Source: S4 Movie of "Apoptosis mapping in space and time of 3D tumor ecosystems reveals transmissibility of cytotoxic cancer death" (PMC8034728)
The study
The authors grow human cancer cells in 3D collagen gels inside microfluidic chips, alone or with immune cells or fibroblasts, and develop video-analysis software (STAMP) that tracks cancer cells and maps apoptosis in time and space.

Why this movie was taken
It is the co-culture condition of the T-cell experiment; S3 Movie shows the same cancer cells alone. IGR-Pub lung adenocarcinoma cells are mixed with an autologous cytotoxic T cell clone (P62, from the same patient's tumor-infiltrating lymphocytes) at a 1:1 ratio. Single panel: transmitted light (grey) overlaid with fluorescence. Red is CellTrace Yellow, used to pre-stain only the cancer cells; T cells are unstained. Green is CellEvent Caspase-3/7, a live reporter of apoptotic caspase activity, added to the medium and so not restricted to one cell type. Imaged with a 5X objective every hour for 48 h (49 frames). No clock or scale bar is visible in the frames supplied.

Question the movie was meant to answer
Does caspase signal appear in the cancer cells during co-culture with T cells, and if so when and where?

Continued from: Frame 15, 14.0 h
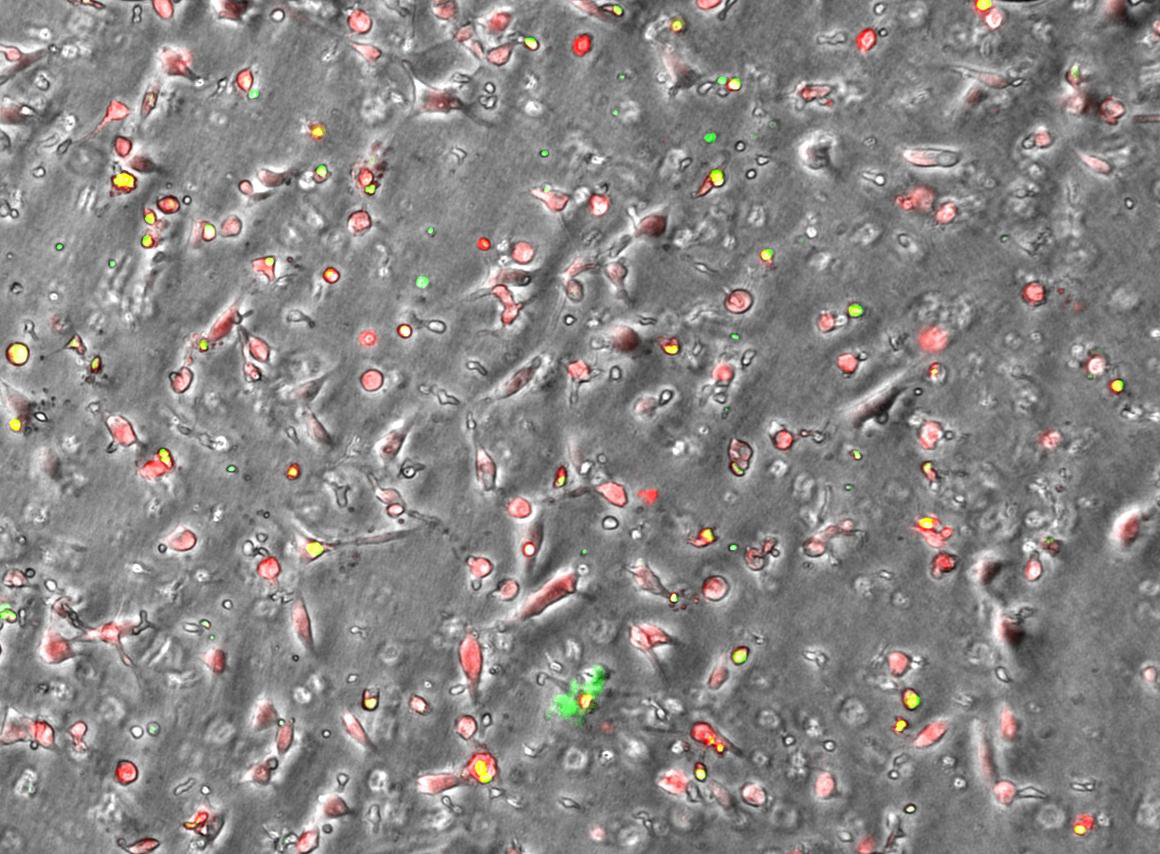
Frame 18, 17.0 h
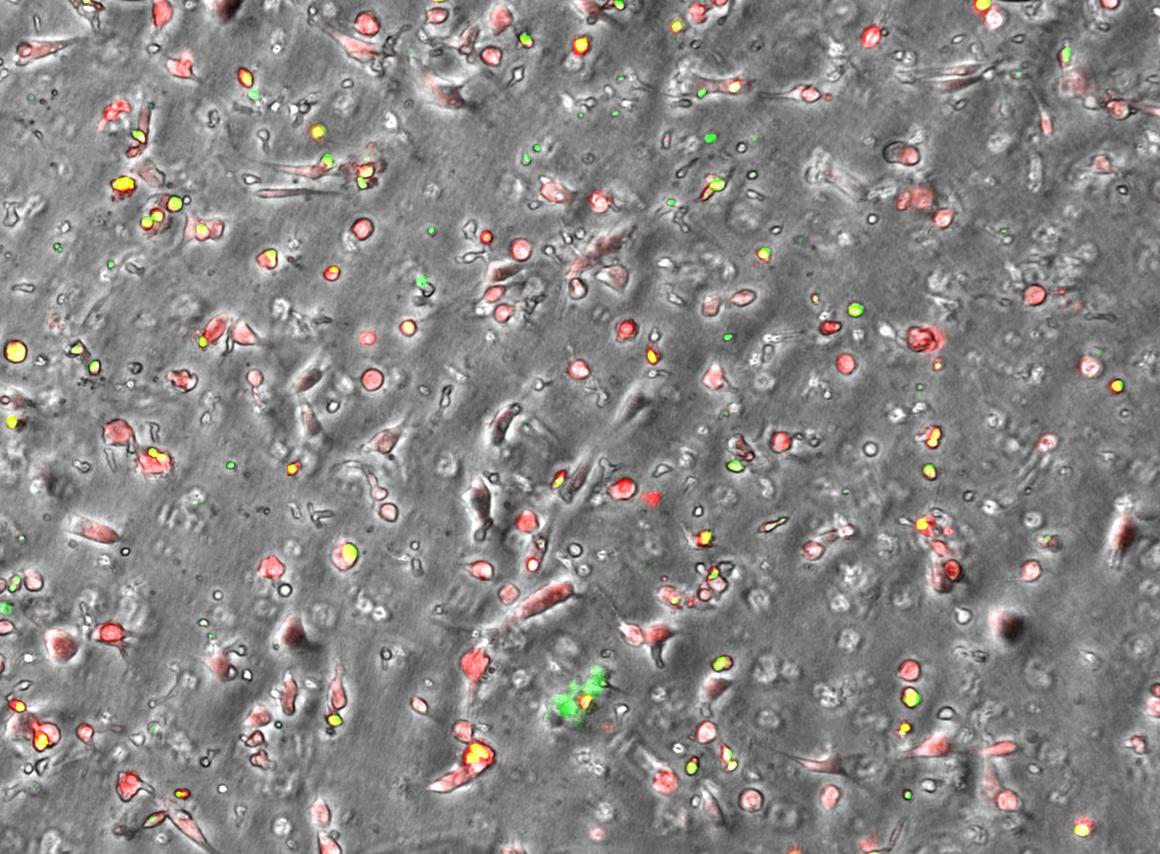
Apoptosis continues to recruit single cancer cells, with condensation sometimes preceding detectable reporter. One lightly labelled cell is broad at 14 h, compact at 15 h, gains a reporter spot at 16 h and brightens by 17 h. This order fits cytoskeletal collapse with reporter lag; no T cell is clearly docked beforehand. A compact, intensely labelled cell, negative through 15 h, also turns positive at 16 h.

The cell that split into two ragged parts by 14 h and a smooth round neighbour break up together. One part carries faint reporter at 15 h and clear reporter by 16–17 h; the neighbour turns lobed at 15 h and lies as small bodies by 17 h, with unlabelled cells around them. Elsewhere a large smooth round cell at 14 h becomes two small, lens-shaped, negative bodies by 17 h. Smooth rounding before splitting suggests cells breaking up at or after division; local T-cell attack could add to it, and these frames cannot separate the two.

The spread cell that took over the ragged corpse's positive body keeps a long process at 14–15 h, then retracts and rounds by 16 h with the body still to one side. Its retraction is not evidence that its own caspases fired. Elsewhere, positive fragments separate from a coherent, negative cancer cell. Many cancer cells remain negative, and some extend into spindles.

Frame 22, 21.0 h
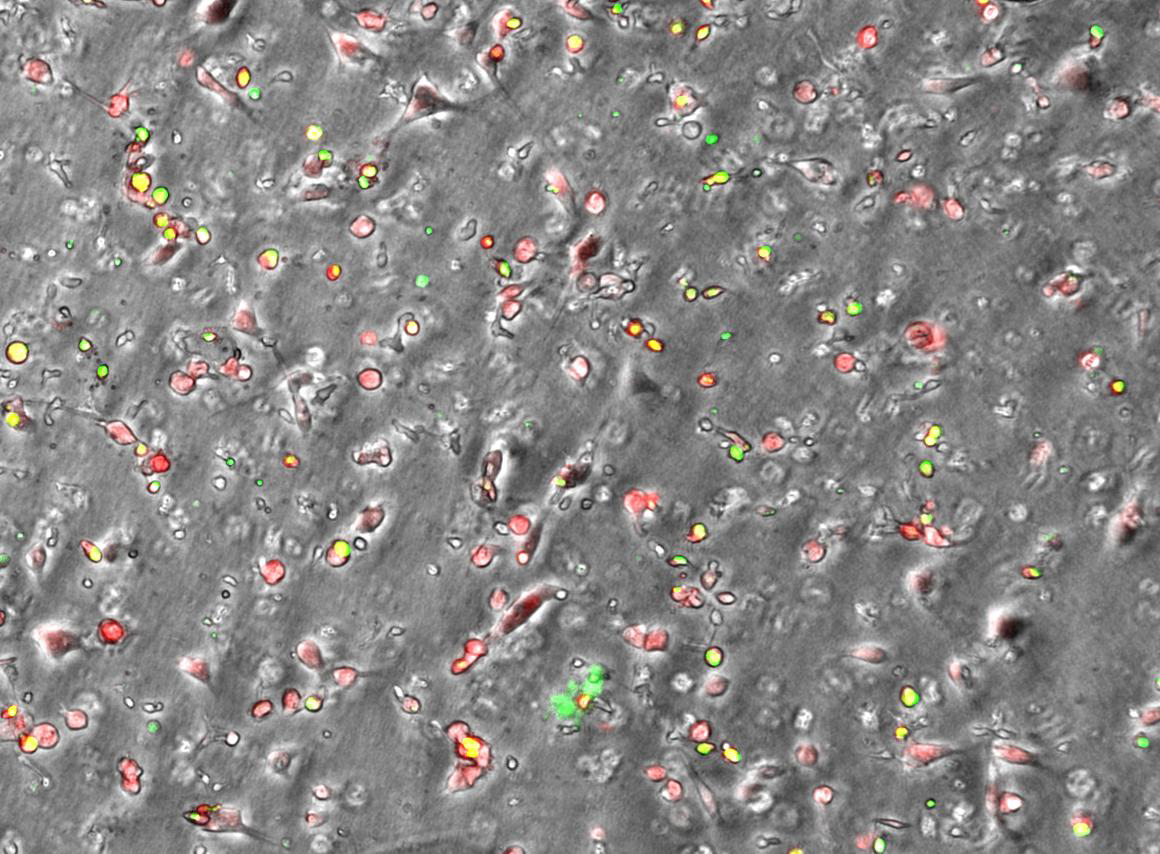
Some cancer cells now divide while others die, so the population is not simply shrinking. The clearest case, left of centre, is spread at 17 h, round and smooth at 19–20 h, then dumbbell-shaped without reporter at 21 h. That sequence fits mitotic rounding followed by cytokinesis, though early blebbing is possible. A second spindle cell rounds at 19 h and by 20 h is replaced by small irregular bodies among unlabelled cells, with a faint reporter speck at 21 h; failed or disturbed division, T-cell attack and overlap remain open. Loss of spreading therefore cannot be read as death on its own.

Division does not guarantee survival. The two lens-shaped bodies left by the large round cell that split at 15–16 h are still negative at 17 h. Reporter appears in one by 19 h and is strong in both by 21 h, with a smaller positive body beside them from 18 h. Two daughters dying a few hours after a division, or the halves of a failed one, fit better than two unrelated deaths; a local T-cell attack could still be the trigger.

Elsewhere an irregular negative cell gains reporter by 19 h and brightens through 21 h. Another smooth cell turns ragged by 19 h yet stays clearly negative, so it is either early or dying differently. Many cancer cells remain negative.

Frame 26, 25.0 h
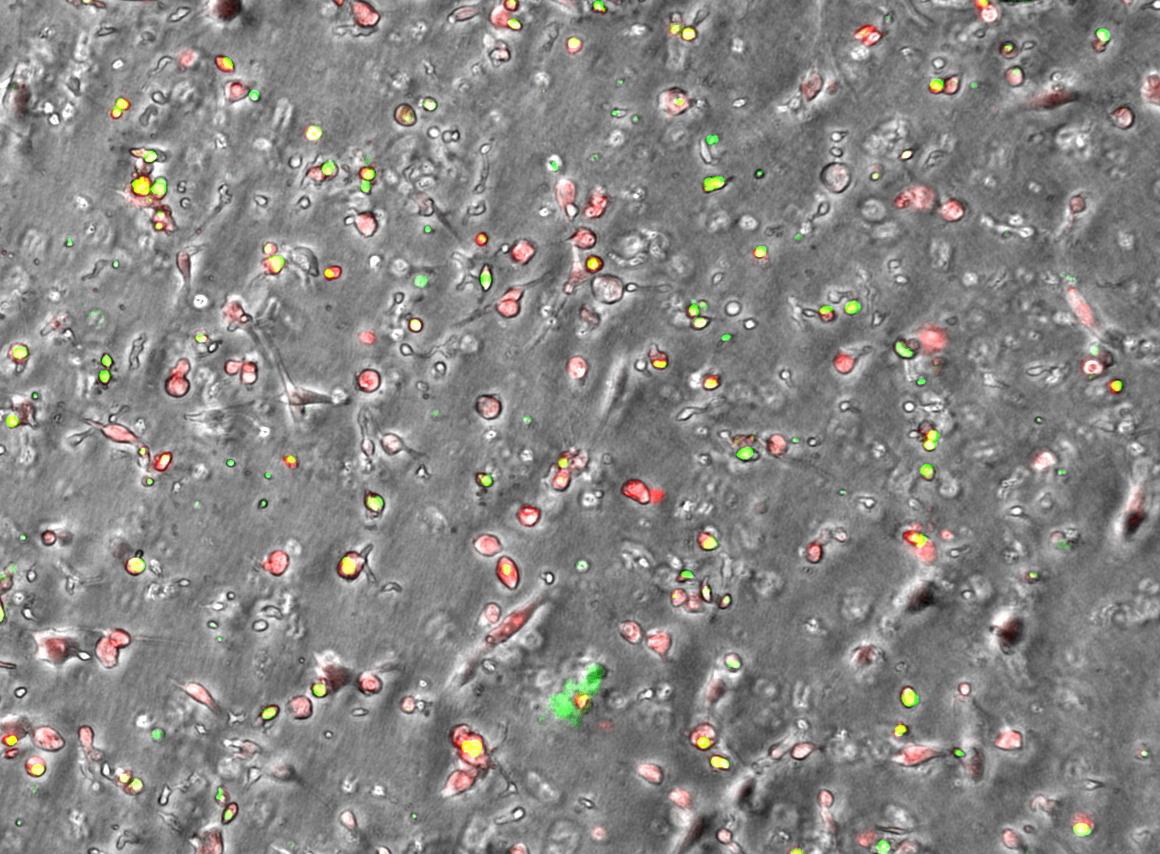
One reporter-negative cancer cell gives a clearer sequence for T-cell killing. Left of centre, the cell is grainy but still broad at 21–22 h, with an unlabelled body beside or near it. It condenses at 23 h with a body against it, turns caspase-positive at 24 h and brightens by 25 h. Proximity comes before collapse, and collapse before reporter, as expected of a lethal hit followed by caspase activation and probe cleavage. The grainy start still allows earlier injury, and an unlabelled body is only probably a T cell.

The dumbbell-shaped cell from 21 h separates into two bodies that remain reporter-negative through 25 h, which strengthens division over blebbing. Nearby, a faint spindle cell rounds by 24 h and stays negative, perhaps entering mitosis.

An intensely labelled, lobed cell beside a large spindle gains a reporter spot at 22 h, yet becomes a smooth oval and keeps a spot through 25 h. Its death may be slow, or the spot could be attached debris. The spindle remains spread and negative.

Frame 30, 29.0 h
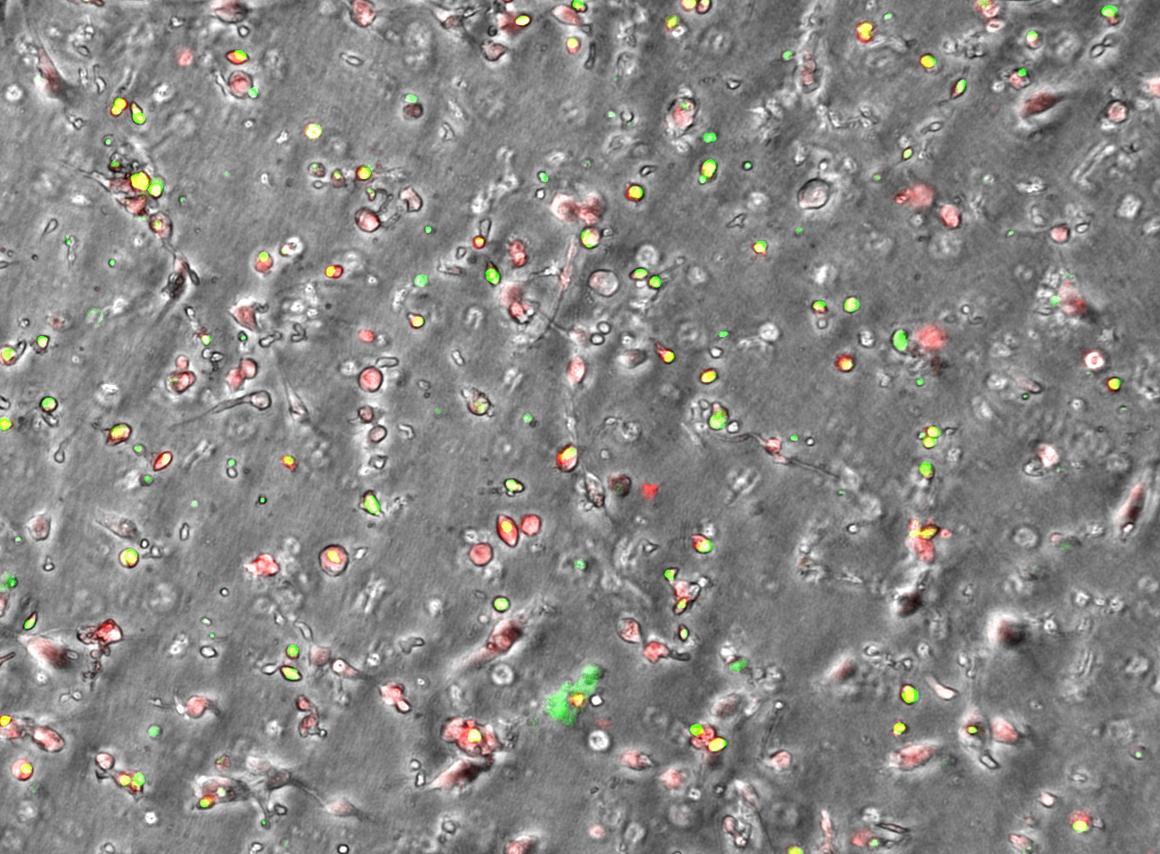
Caspase activation can run through to loss of signal within a few hours, as one intensely labelled cancer cell near the centre shows. The cell is smooth and negative at 25 h, turns ragged and positive at 26 h and peaks around 27 h. By 28–29 h, what is probably the same cell is dark and grainy, with little reporter or CellTrace. Losing both dyes fits membrane rupture after apoptosis. Matching this, positive bodies across the field now level off at about 100 although new deaths continue.

Beside the large spindle cell, a pale round neighbour condenses by 26 h, gains reporter at 27 h and is a bright, CellTrace-poor body by 29 h. A small bright unlabelled body touches it at 25 h and stays against it through 28 h, so contact comes before collapse and reporter; it may be a T cell, but a bleb or debris could look the same. The spindle stays spread and negative. Positive bodies lacking CellTrace may therefore include cancer cells, not only dying T cells or fragments.

A third cell, round at 25 h, spreads by 27 h, then collapses with weak reporter at 28 h, so it was probably viable shortly before dying. Thin unlabelled cells lie nearby, but none is clearly docked on it or on the central cell beforehand. Many cancer cells remain negative.

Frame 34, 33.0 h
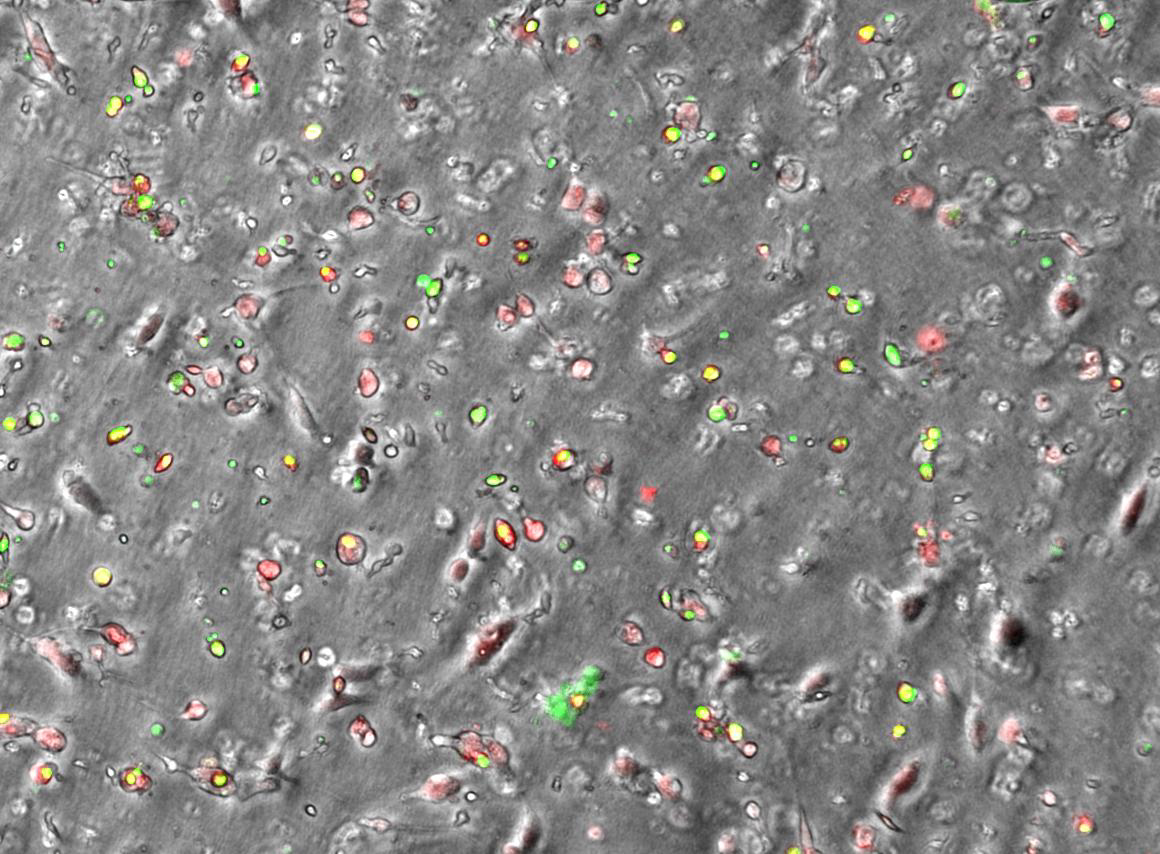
Cancer-cell division and apoptosis run side by side in this interval. The clearest division is beside the lens-shaped reporter-positive cell. A labelled cell is smooth and round at 29–30 h, two-lobed at 31 h, and by 32–33 h two reporter-negative bodies separate and lengthen. Mitotic rounding, cytokinesis and respreading explain this better than blebbing, so the cells can still proliferate among T cells.

A grainy, weakly positive cell nearby condenses into a compact, bright body by 30 h and stays positive through 33 h. Its visible collapse takes about an hour, but the signal persists for several. An unlabelled body lies close only once it has collapsed, so the trigger remains unknown. Elsewhere, a labelled cluster loses reporter by 31 h and lies in fragments at 33 h, again suggesting late leakage.

The lens-shaped cell, once lobed beside the large spindle, keeps a sharp outline and a reporter spot throughout, so it is dying slowly or holds another cell's debris. The cluster below the spindle, strongly positive since the first hours, changes more: its large reporter mass shrinks to a small spot at its edge while the labelled material around it stretches by 32–33 h. Corpse material is being broken down or leaking there, probably with living cancer cells in contact.

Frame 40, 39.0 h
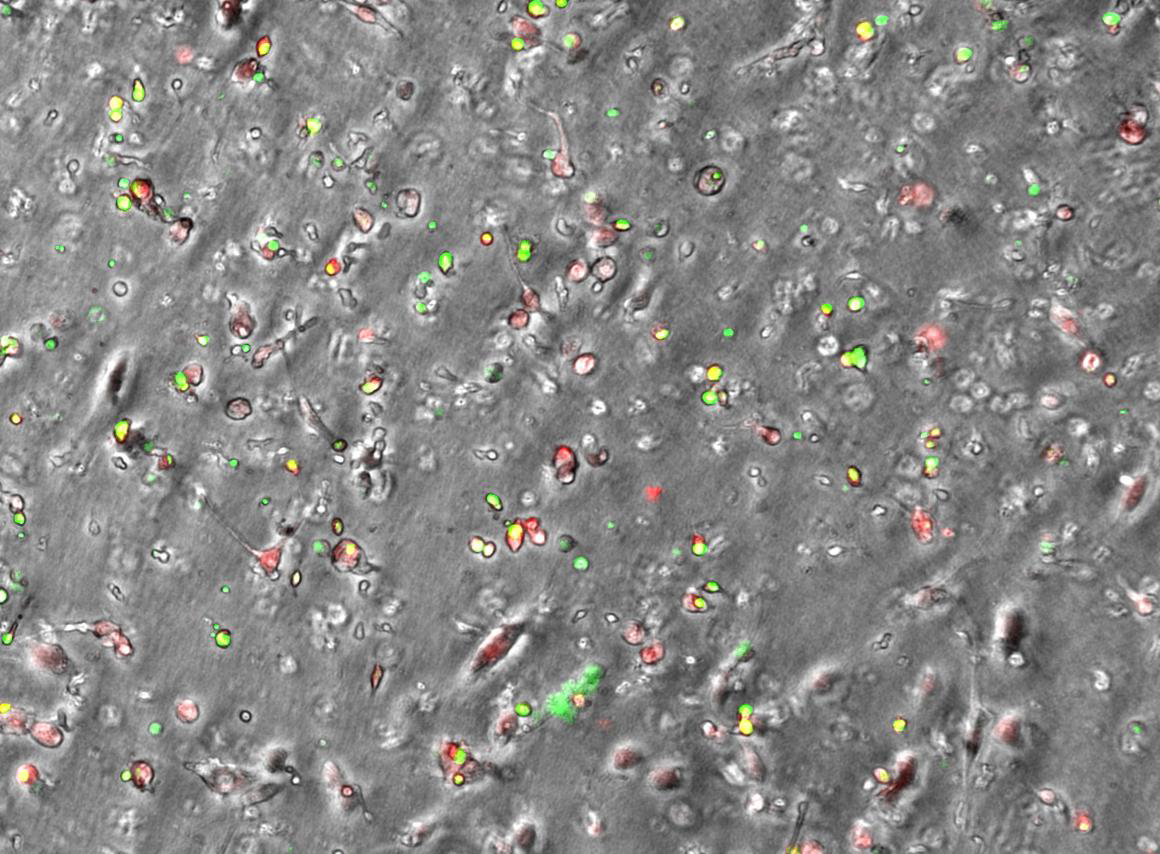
Both daughters of the cancer cell that divided at 31 h appear to die. They are spread and reporter-negative at 33 h. The upper one condenses at 34 h and turns caspase-positive at 35 h; the lower one shrinks at 35 h, is slender and still negative at 36 h, and positive by 37 h. By 39 h they lie as two compact positive bodies side by side. Death within four to six hours of division could reflect faulty mitosis, stress or T-cell attack. Unlabelled bodies pass nearby, but none is clearly docked on either cell before it condenses.

A pale cell, reporter-negative and round at 33 h, carries a small caspase-positive body from 36 to 39 h while travelling, elongating and rounding again. It is probably the same cell throughout, and its continued motility favours an engulfed or attached fragment over its own apoptosis. A larger CellTrace-poor positive body also shifts, reaching a double-positive one by 38 h; neighbouring motile cells may be dragging it, so spatial overlap can inflate apparent cancer-cell positivity.

Some deaths end quickly: a weakly positive cell brightens by 35 h, then is dark and nearly reporter-free at 36 h, fitting membrane rupture, though focus may contribute. A round negative cell meanwhile puts out processes, so survivors keep spreading among T cells.

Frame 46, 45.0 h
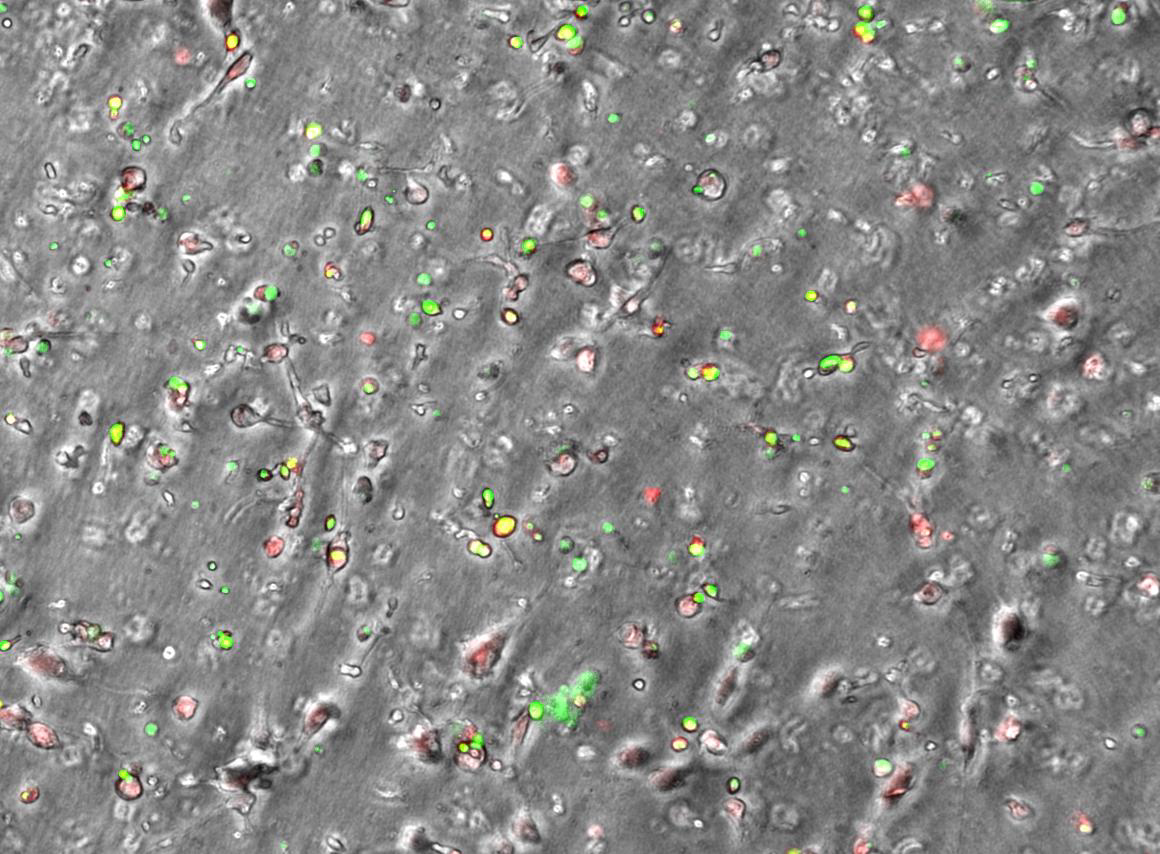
Apoptosis still runs cell by cell, and one small, lens-shaped cancer cell shows its late course. It has little reporter at 39 h, is clearly caspase-positive by 40–41 h while still tapered, and shrinks to a compact body by 42–43 h. By 44–45 h both dyes are faint, probably because its membrane has ruptured. Here caspase activity precedes full collapse, and no docked T cell is evident beforehand. Another round, bright positive cell loses most of its signal between 44 and 45 h, so late counts again miss earlier deaths.

Beside a persistently positive cell, a labelled negative neighbour elongates at 41 h, and only small positive specks remain there at 42 h. It may have fragmented, although migration is possible.

Survivors still remodel. A large negative spindle shortens into a triangular shape and stays spread, while a cell with a long process retracts by 41 h yet remains reporter-negative through 45 h. A cell with an internal positive body becomes tapered rather than disintegrating, which favours engulfed debris over its own death.

